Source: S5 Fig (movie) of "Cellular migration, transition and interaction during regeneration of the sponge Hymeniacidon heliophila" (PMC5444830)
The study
The authors let internal tissue of living sponges attach to glass coverslips inserted into a cut explant for at least four days in the sea. Removing the coverslip (time 0) starts regeneration in a dish of natural seawater at 18–20 °C. They film the first hours to describe how the different cell types and structures behave.

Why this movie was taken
It follows choanocyte chambers, spherical structures made of flagellated epithelial cells (choanocytes), within the attached tissue. No added cells or drug are mentioned. The images are greyscale transmitted light with no visible fluorescent marker; the exact contrast mode is not stated. The two panels appear to be the same field at two focal planes; which one is nearer the glass is not stated. Long straight rods are silica spicules. Chambers are not marked in the first and last frames. One frame every 10 min; the printed clock runs from 00:00:00 to 12:40:00 (h:min:s). Scale bar appears to read 50 µm.

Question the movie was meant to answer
What happens to the choanocyte chambers, in shape and position, during early regeneration, and how do the surrounding tissue and spicules behave?

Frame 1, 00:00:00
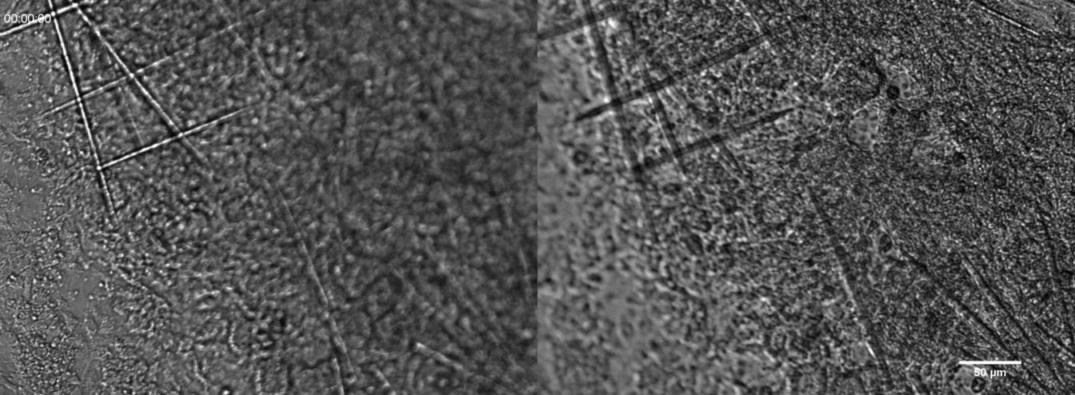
This is a sponge fragment newly separated from its body, with its water-pumping tissue spread against glass. In an intact sponge, choanocytes line small spherical chambers, and their beating flagella draw water through canals while their microvillar collars trap food particles. Flattened pinacocytes line the canals and cover the surface. Between these layers lies the mesohyl, a collagenous matrix with crawling cells such as archaeocytes, stiffened by silica spicules. Removing the coverslip from the explant cut this tissue off from the main canal system. The movie asks whether its chambers persist, move, change shape or come apart as the fragment reorganises.

At time 0 the tissue is dense on one side and thins to a ragged margin, beyond which scattered small cells or cell fragments lie on the glass; no continuous covering epithelium is evident at that edge. Spicules cross one another near the margin and run singly deeper in, probably still held by matrix and cells. In one focal plane, pale rounded areas roughly 25–35 µm across sit within the granular tissue. Their size would suit choanocyte chambers, but they could also be canal spaces, since neither collars nor flagella are resolved. One still frame cannot show whether any chamber is pumping or any cell is migrating.

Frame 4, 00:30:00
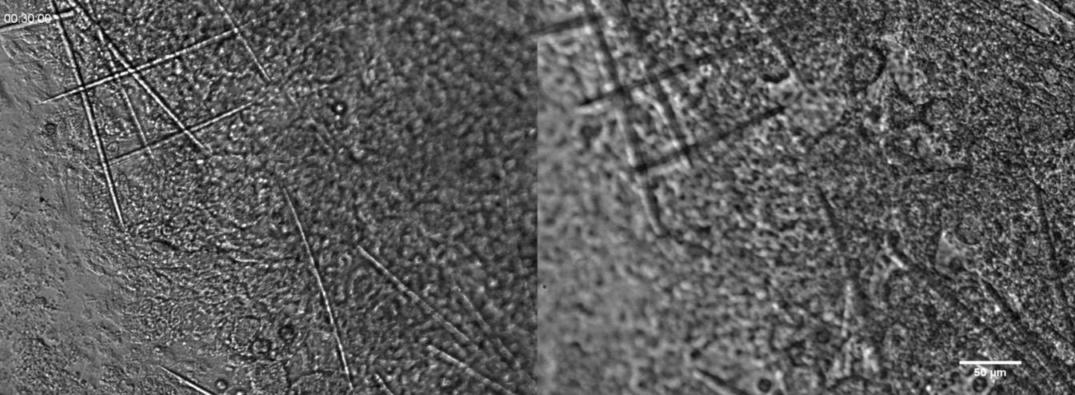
The fragment's spicule framework and inner bodies largely hold over the first half hour, and its free edge changes less than it seems to. The loose round cells or fragments outside the margin look flatter from 10 minutes on, but the focus of this plane shifts in the same step, and a granular patch of them stays on the glass. Some may have spread or washed away; this is not established. In explants of this kind, thin areas are a single layer of basopinacocytes stuck to the glass [PMC13582140], so the smooth, thinly textured zone is probably that basal epithelium.

Deeper in, granular round bodies about 25–30 µm across now stand out by their dark rims, several beside pale, angular spaces. This makes the rounded bodies the better chamber candidates and the pale areas noted earlier more likely canal spaces or gaps. Some outlines recur from 10 to 30 minutes, arguing against immediate wholesale chamber breakdown. The crossed spicules shift by only micrometres, suggesting that matrix and cells still hold them; pumping remains unresolved.

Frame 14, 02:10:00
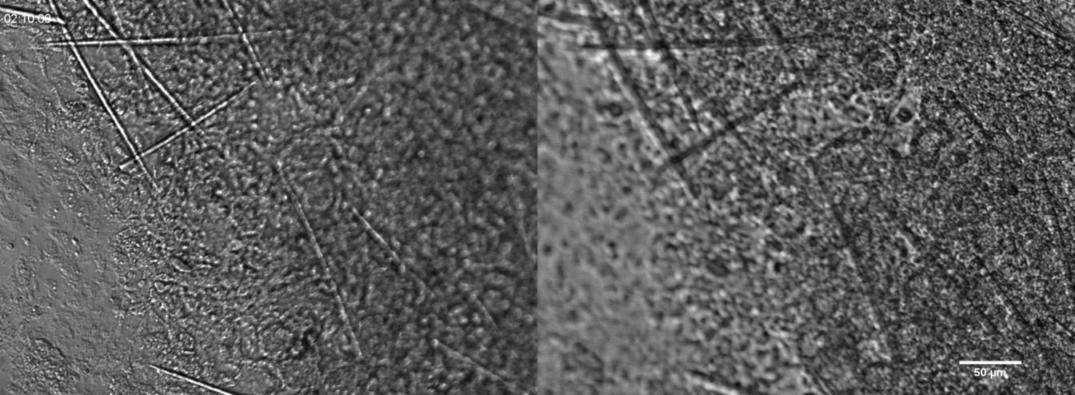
The sponge tissue is now remodelling mechanically: its dense margin draws inward by tens of micrometres, leaving a wider thin, smooth zone outside it. The crossed spicules separate and rotate in opposite senses. One swings nearly 20° to lie flatter, almost entirely after 1 h 20 min; a short rod at the very edge has been turning the same way throughout, by about 25°. Another steepens, and the outermost crossed one tilts with its tip moving about 40 µm, both steadily. Such uneven motion argues against stage drift; probably crawling or contractile mesohyl cells and pinacocytes pull on the matrix holding the rods. Retraction and cell redistribution cannot be separated here.

Deeper in, several dark-rimmed chamber candidates persist. One about 25 µm across, close to the margin, stays recognisable and nearly in place from 0:40 to 2:10; another, deeper, keeps its ring over the same time and shifts by only about 10 µm; a third sits beside a pale space. They sharpen and blur as focus varies but do not break up. A neighbouring pale space shrinks or closes while another, near the spicule crossing, expands around several dark cells, suggesting that canal spaces or gaps are being reshaped.

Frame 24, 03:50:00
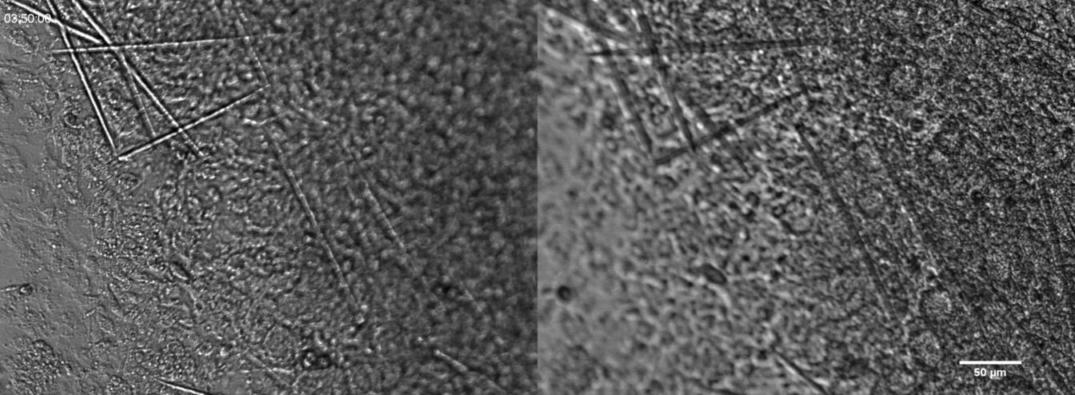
The fragment keeps reshaping its tissue without dismantling its chambers. The rounded, rimmed body near the margin stays in nearly the same place to about 3:50. Deeper in, two granular bodies about 25 µm across lie side by side and can be followed from 2:30 to 3:50; they move inward together by roughly 15–20 µm and stay round. Being carried as whole bodies while the margin reorganises suggests that their cells still adhere to one another. Their collars and flagella remain unresolved.

The pale space near that crossing shrinks by 2:40 and is largely filled by 3:20, so its earlier expansion was transient. Cells probably moved in, or a canal space contracted.

The outermost crossed spicule withdraws its tip by roughly 40 µm, mainly between 2:30 and 3:00, while its neighbour's tip advances past the same oblique rod. Opposed sliding implies local pulling by cells or matrix rather than whole-tissue drift, though tilting could contribute. The margin has stopped retracting; it now frays outward, with cells or processes entering the smooth zone, probably crawling or spreading on the glass.

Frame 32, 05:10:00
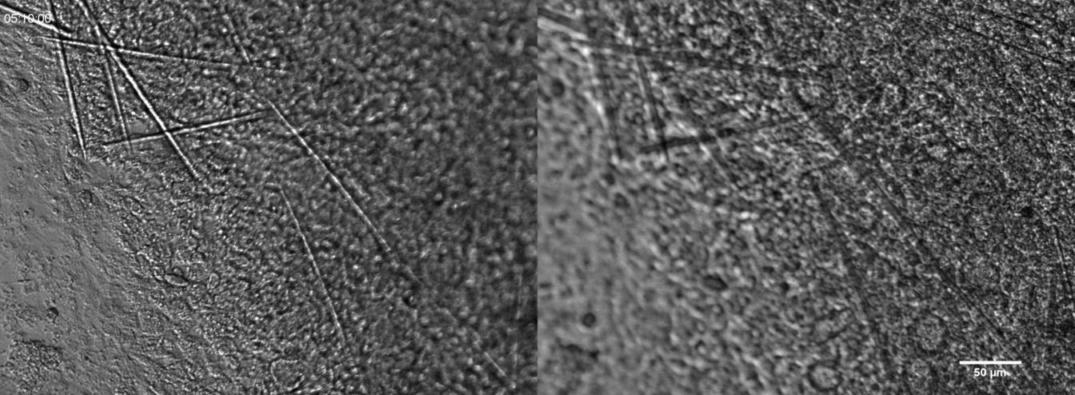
The sponge fragment now shears: its inner tissue flows along the margin at roughly 10 µm/h, carrying intact chamber candidates, while a cell clump on the glass outside stays put. Two rounded, granular bodies about 25 µm across keep their shape over the 80 minutes while moving roughly 15–25 µm. One of them is the body already followed since 2:30. This supports chambers being transported as units rather than breaking apart, though no beating flagella are resolved.

The crossed spicules record the uneven movement. The inner ends of two rods travel the same way as the chambers while their outer ends lag or move oppositely, turning the rods about 10–15°. The outermost rod swings its tip outward by about 20 µm. A deeper spicule progressively approaches the crossing, either sliding toward the margin or tilting into focus. So local pulling continues, but on top of a shared tissue flow, probably driven by crawling and contractile cells acting through the matrix.

Near the margin, the paler gaps between cells largely fill with fine granular texture, probably through cell influx and compaction, though a focus change could exaggerate this.

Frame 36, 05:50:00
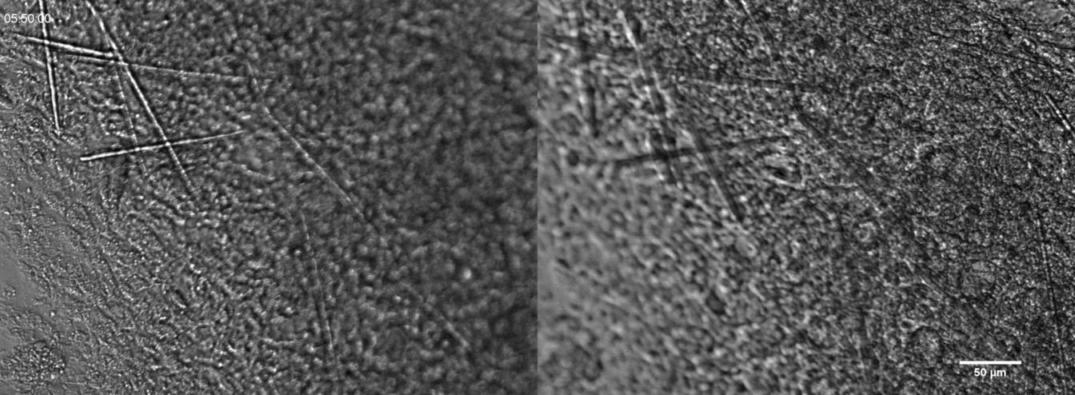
The sponge fragment now spreads outward over the glass, and its marginal spicules go with it. Granular cells occupy much of the formerly smooth zone by 5:50, extending the outward fraying seen earlier, although a focus change may exaggerate the gain. The outer clump stays nearly fixed, so stage drift is unlikely. Both ends of the crossing rod shift outward by roughly 20–30 µm, mostly after 5:30, while the outermost rod's tip withdraws more steadily by a similar distance. The crossing rod has thus moved largely as a unit, probably carried by matrix and crawling cells, but its neighbours still slide and tilt independently.

Deeper in, the chamber candidate followed since 2:30 is still round and granular, about 25 µm across, and drifts only some 8 µm farther along the margin. Its companion moves toward the edge of the field and becomes harder to see. There is no sign of general breakdown; flagella are unresolved.

A dark, spindle-shaped body about 45 µm long appears at different places between 5:20 and 5:40. It is probably a swimming ciliate from the seawater, perhaps feeding on debris, rather than a sponge cell.

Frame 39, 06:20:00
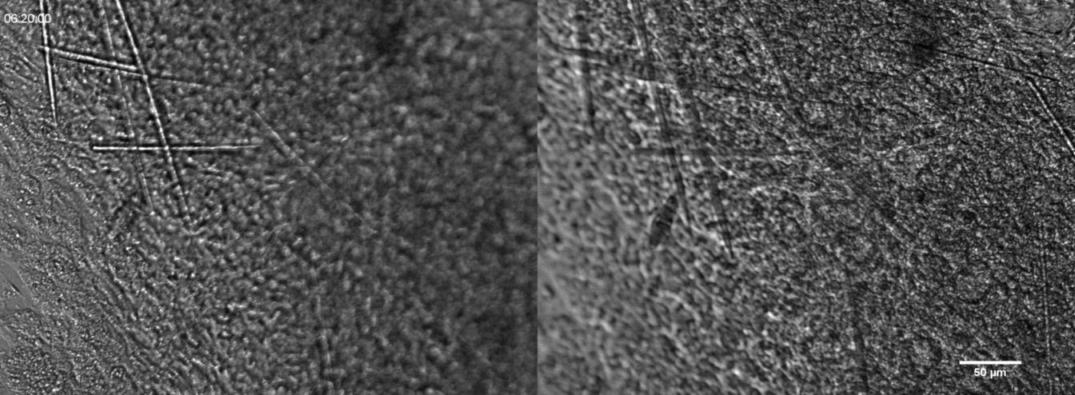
The sponge's rim is now advancing over the bare zone, its textured edge gaining roughly 30 µm in 30 minutes toward the cell clump on the glass. Behind it, two crossed rods turn together: the oblique rod steepens by roughly 10° and the rod crossing it rotates as much in the same sense, so their crossing angle stays near 70°. The outermost rod hardly turns. A joint rotation fits shear in the tissue between these rods better than gathering toward one direction. A second rod comes into focus beside the oblique one by 6:10 and runs almost parallel to it. Some deeper rods fade as others sharpen, so tilting or focus contributes.

Outside the dense edge, fine streaks now run along the margin, perhaps elongated cells or matrix under tension. The pale space near the crossing loses its outline by 6:00, again consistent with a changeable canal or gap. Deeper in, the followed chamber candidate persists at 6:20; its outline is somewhat oval from 6:00, as if the flowing tissue squeezes or tilts it.

The spindle-shaped body lingers beside the spicules, changing orientation. This favours a ciliate exploring or feeding within or against the tissue over one merely swimming past.

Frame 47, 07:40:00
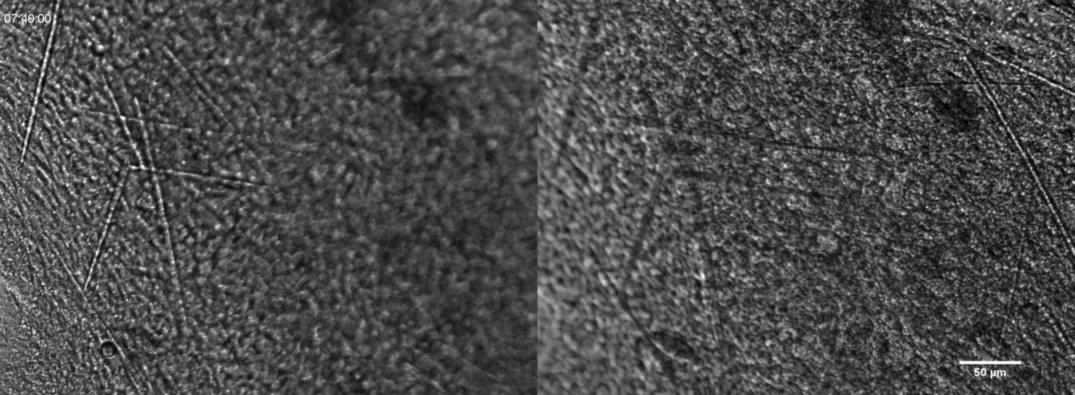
The sponge fragment overruns the bare glass beside it: its textured rim advances at roughly 0.5–1 µm/min, engulfs the cell clump that had stayed put for hours, and by 7:40 fills nearly all of the once-smooth zone in view. Fine streaks run parallel to the margin in this new sheet, probably elongated cells or matrix stretched along the flow. Other work on this preparation describes inner tissue spreading over areas that hold only a basal epithelium [PMC13582140]. Transmitted light falls by roughly 10% through most of the tissue and only about 2% in the outermost corner, so the tissue has probably also thickened.

The tissue still shears. An oblique rod slides some 50–60 µm along the margin, while a chamber candidate deeper in moves only about 20 µm, and outward. The rods mostly turn in the same sense but unequally: the outermost by about 20°, the oblique one by 5–8°. Its neighbour swings past parallel by about 30°, so their parallel arrangement was a passing stage of rotation.

Rounded granular chamber candidates of about 20–25 µm are still distinct, including the one followed since 2:30. An out-of-focus dark mass, trailing a blurred strand, passes over the inner tissue; it probably lies outside it and says little about flow. The probable ciliate keeps reorienting near the rods' ends.

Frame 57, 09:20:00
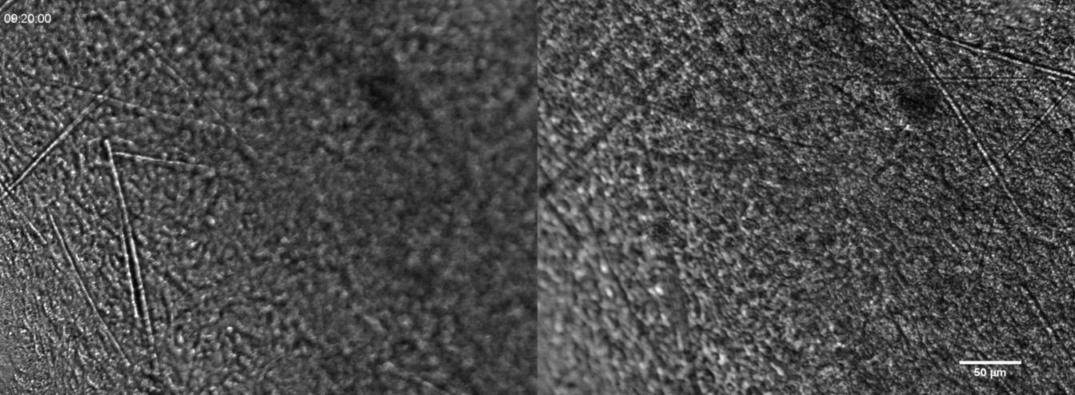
The sponge's flow along its margin now reverses. Until about 7:10–7:40 the inner tissue and its chambers drifted one way along the edge; now they move outward and back the other way, at roughly 10 µm/h, and the rim goes fastest. A small round body about 10 µm across, probably a rounded cell or trapped particle, travels along the edge in the new direction at a steady 2 µm/min or so until it leaves the field. The outermost oblique rods go the same way, their outer ends outrunning their inner ends, so they flatten by 25–30°. The two inner rods barely rotate and shift about 30 µm outward, keeping their mutual angle; a deeper rod shifts by a similar distance. So tissue spreads outward while its rim streams sideways, probably driven by cells crawling on the glass and hauling matrix. The reversal suggests that the main pull has moved to another group of cells, though nothing here identifies it.

The followed chamber candidate moves about 25 µm in the same outward and reversed direction. Its outline is weak between about 8:00 and 8:50 but clear again by 9:00–9:20, still about 25 µm across. The probable ciliate moves out past the margin by 8:10 and is not seen afterwards, supporting its being a visitor.

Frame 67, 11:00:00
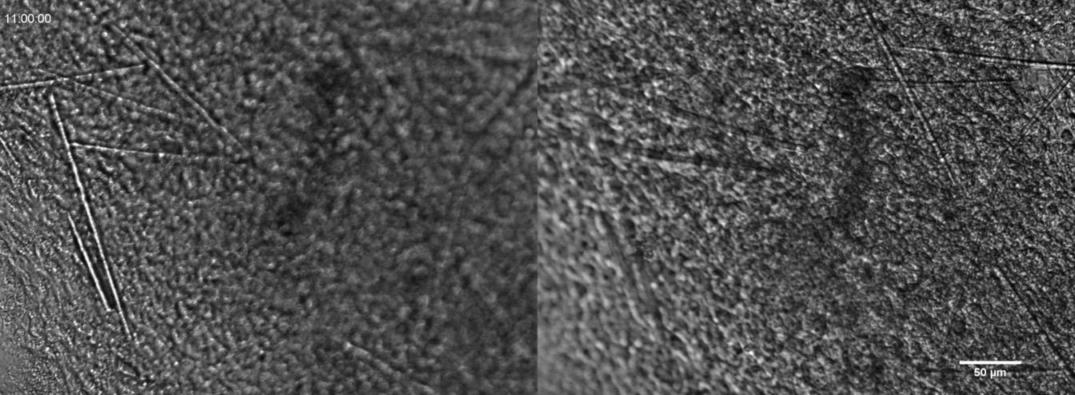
The sponge tissue is still moving outward and turning its marginal skeleton. The inner oblique rod and a deeper spicule shift outward by roughly 30–45 µm, while the outermost rod flattens by another 30–35°, mostly between 9:40 and 10:30, until it lies nearly perpendicular to its oblique neighbour. That neighbour turns only about 5°, so the uneven pull at the rim continues, probably from cells hauling matrix along the glass.

Deeper in, the followed chamber candidate keeps a fine round outline and shifts only about 10–15 µm, and a second body of similar size, about 25 µm across, holds its place nearby from about 9:40. If the tracking is right, the first has stayed whole for more than eight hours while the tissue around it flowed, reversed and spread. Flagella remain unresolved.

The dark mass is now one end of a blurred, elongated body over 100 µm long, which pivots about that end through a large angle and bends by 11:00, as neighbouring rods barely turn. It is probably a small animal or a loose strand lying outside the focal planes.

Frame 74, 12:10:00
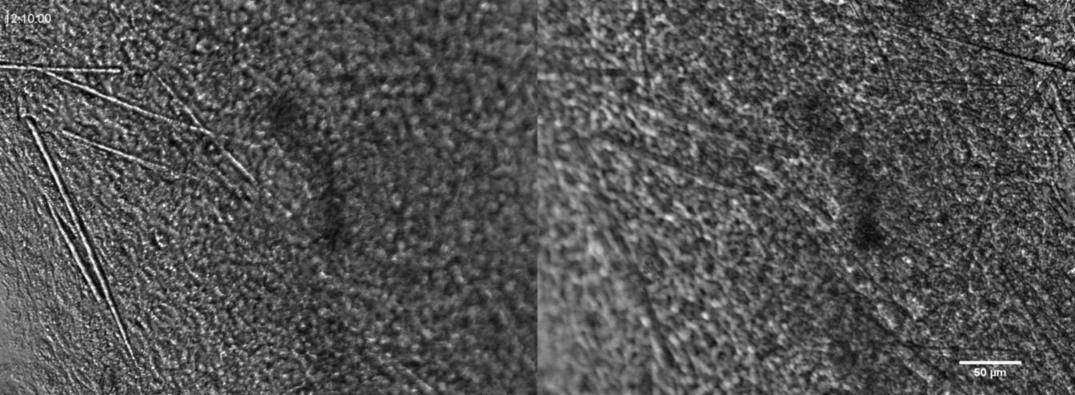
The sponge's marginal tissue now appears to be stretching obliquely, drawing its spicules toward a common direction. The outermost rod and the steep rod beside it turn in opposite senses, closing their angle from about 80° to 65°, while a third rod swings some 10–15° to lie nearly parallel to its neighbour. Opposed turning argues against simple rotation of the whole fragment; probably cells spreading outward and along the rim strain the matrix. Much of the outermost rod's turn comes before 11:40. Its inner tip and the near end of the steep rod also shift outward by roughly 20–25 µm, so spreading continues. As before, this alignment could be temporary.

Deeper in, the chamber candidate followed since 2:30 loses its outline after about 11:10, and its neighbour fades soon after. A few other rounded bodies appear intermittently, such as one about 25 µm across near 12:00. The two may have left the focal plane or been covered by thicker tissue, but this time breakdown cannot be excluded.

The long dark body stays curved in the same area while its ends shift in different directions; this still does not distinguish a small animal from a loose strand.

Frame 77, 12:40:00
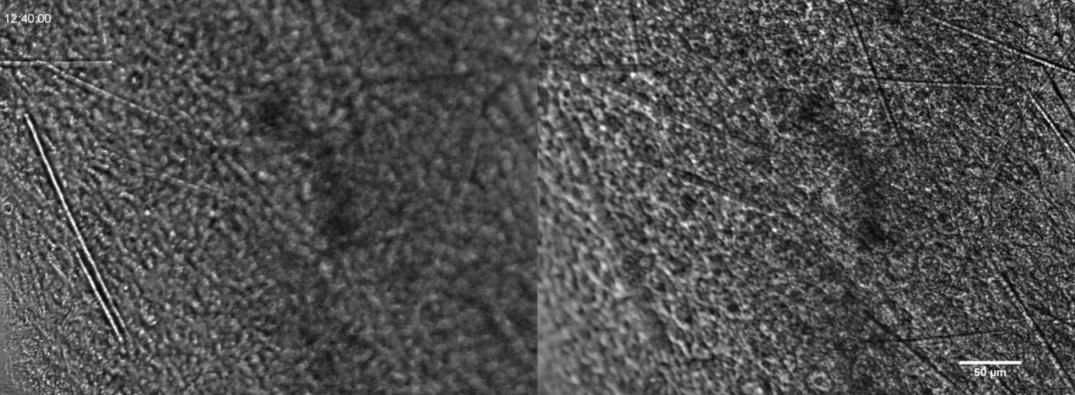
The sponge's marginal skeleton has almost stopped turning. The outermost rod and its steep neighbour keep an angle of about 65°, and their visible ends shift by only about 5–10 µm, so the earlier closing has paused. The rim texture outside the rods is also essentially unchanged. Forces on the matrix may be nearly balanced here, but 30 minutes is too short to show that the framework has settled.

Deeper spicules abruptly sharpen by 12:20 as others fade; this is better explained by focus than by new rods or rapid movement.

Chamber-like outlines are now scarce: a small dark-rimmed ring near the edge of the field is the clearest, and faint ones deeper in hardly stand out from the granular tissue. Earlier tracked bodies show that chambers can stay whole for hours, but their state at the end is open. In this species, chamber epithelium is reported to come apart later within the first day [PMC13582140], so the scarcity could be the start of that, or only a change of focus and tissue thickness.

The long dark body keeps its curve and place, making a loose strand somewhat likelier, although a resting animal remains possible.

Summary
In a sponge, choanocyte chambers pump water while mesohyl cells, pinacocytes and matrix hold the chambers and spicules in a tissue that can rearrange. Here, a fragment cut off from its canal system reorganised by moving tissue, and its chamber candidates were carried along for hours. The dense margin drew inward by tens of micrometres until about 2:40, then frayed outward by 3:50. From about 4:00 the inner tissue flowed along the margin at roughly 10–15 µm/h. Between about 5:20 and 7:40 the rim advanced over the bare zone, engulfed a cell clump on the glass and filled nearly all of that zone, while the tissue probably thickened. Around 7:10–7:40 the flow along the margin reversed, and tissue then moved outward and back, fastest at the rim. Spicules slid and turned unequally throughout; one marginal rod turned through about 100° between 6:10 and 11:40, and turning nearly stopped after 12:10. Probably crawling and contractile cells pulled on the matrix; individual cells could not be followed doing so.

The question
The movie answers this partly. Rounded granular bodies of about 20–30 µm are the best chamber candidates. One near the margin held its place from 0:40 to about 3:50. Another can probably be followed from 2:30 to about 11:10: it stayed about 25 µm across, turned briefly oval near 6:00, and rode the tissue along the margin, outward and back, though its outline is weak between 8:00 and 8:50. So some chambers persist and are transported whole for hours. After 11:10 this one and its neighbour lose their outlines and chamber-like bodies are scarce, so late breakdown is not excluded; it would fit the report that chamber epithelium comes apart within the first 24 h [PMC13582140]. Fusion or loss of others also remains possible. Collars, flagella and pumping are unresolved. The surroundings are clearer: the margin retracts, then overruns the glass (compare 2:40, 6:20 and 7:40), and crossed spicules are displaced and rotated individually instead of remaining a fixed scaffold.

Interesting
1. Tissue flow along the margin reverses at about 7:10–7:40, just as the rim finishes crossing the bare zone. Inner texture, a tracked chamber and a body at the rim agree on the later direction, so the reversal is fairly certain; its cause is a guess. Different cell groups may drive the two phases, or the rim may lead once it has met other tissue. Test by tracking labelled cells and matrix beads over a wider field, with and without actomyosin inhibitors.

2. A pale space beside the spicule crossing expands by 2:10 and is largely filled by 3:20. It could be a contracting canal or a gap invaded by cells. Confidence is moderate for the closure and low for the cause. Test with a pinacocyte membrane label, fluorescent dextran and confocal stacks.

3. A spindle-shaped body about 45 µm long, probably a ciliate, appears by 5:20–5:40 and lingers near the spicules until it moves past the margin by 8:10. It may graze debris or exploit exposed tissue. Its identity is likely but unproven, and feeding was not seen. Test with faster imaging, sequencing, and filtered versus natural seawater.

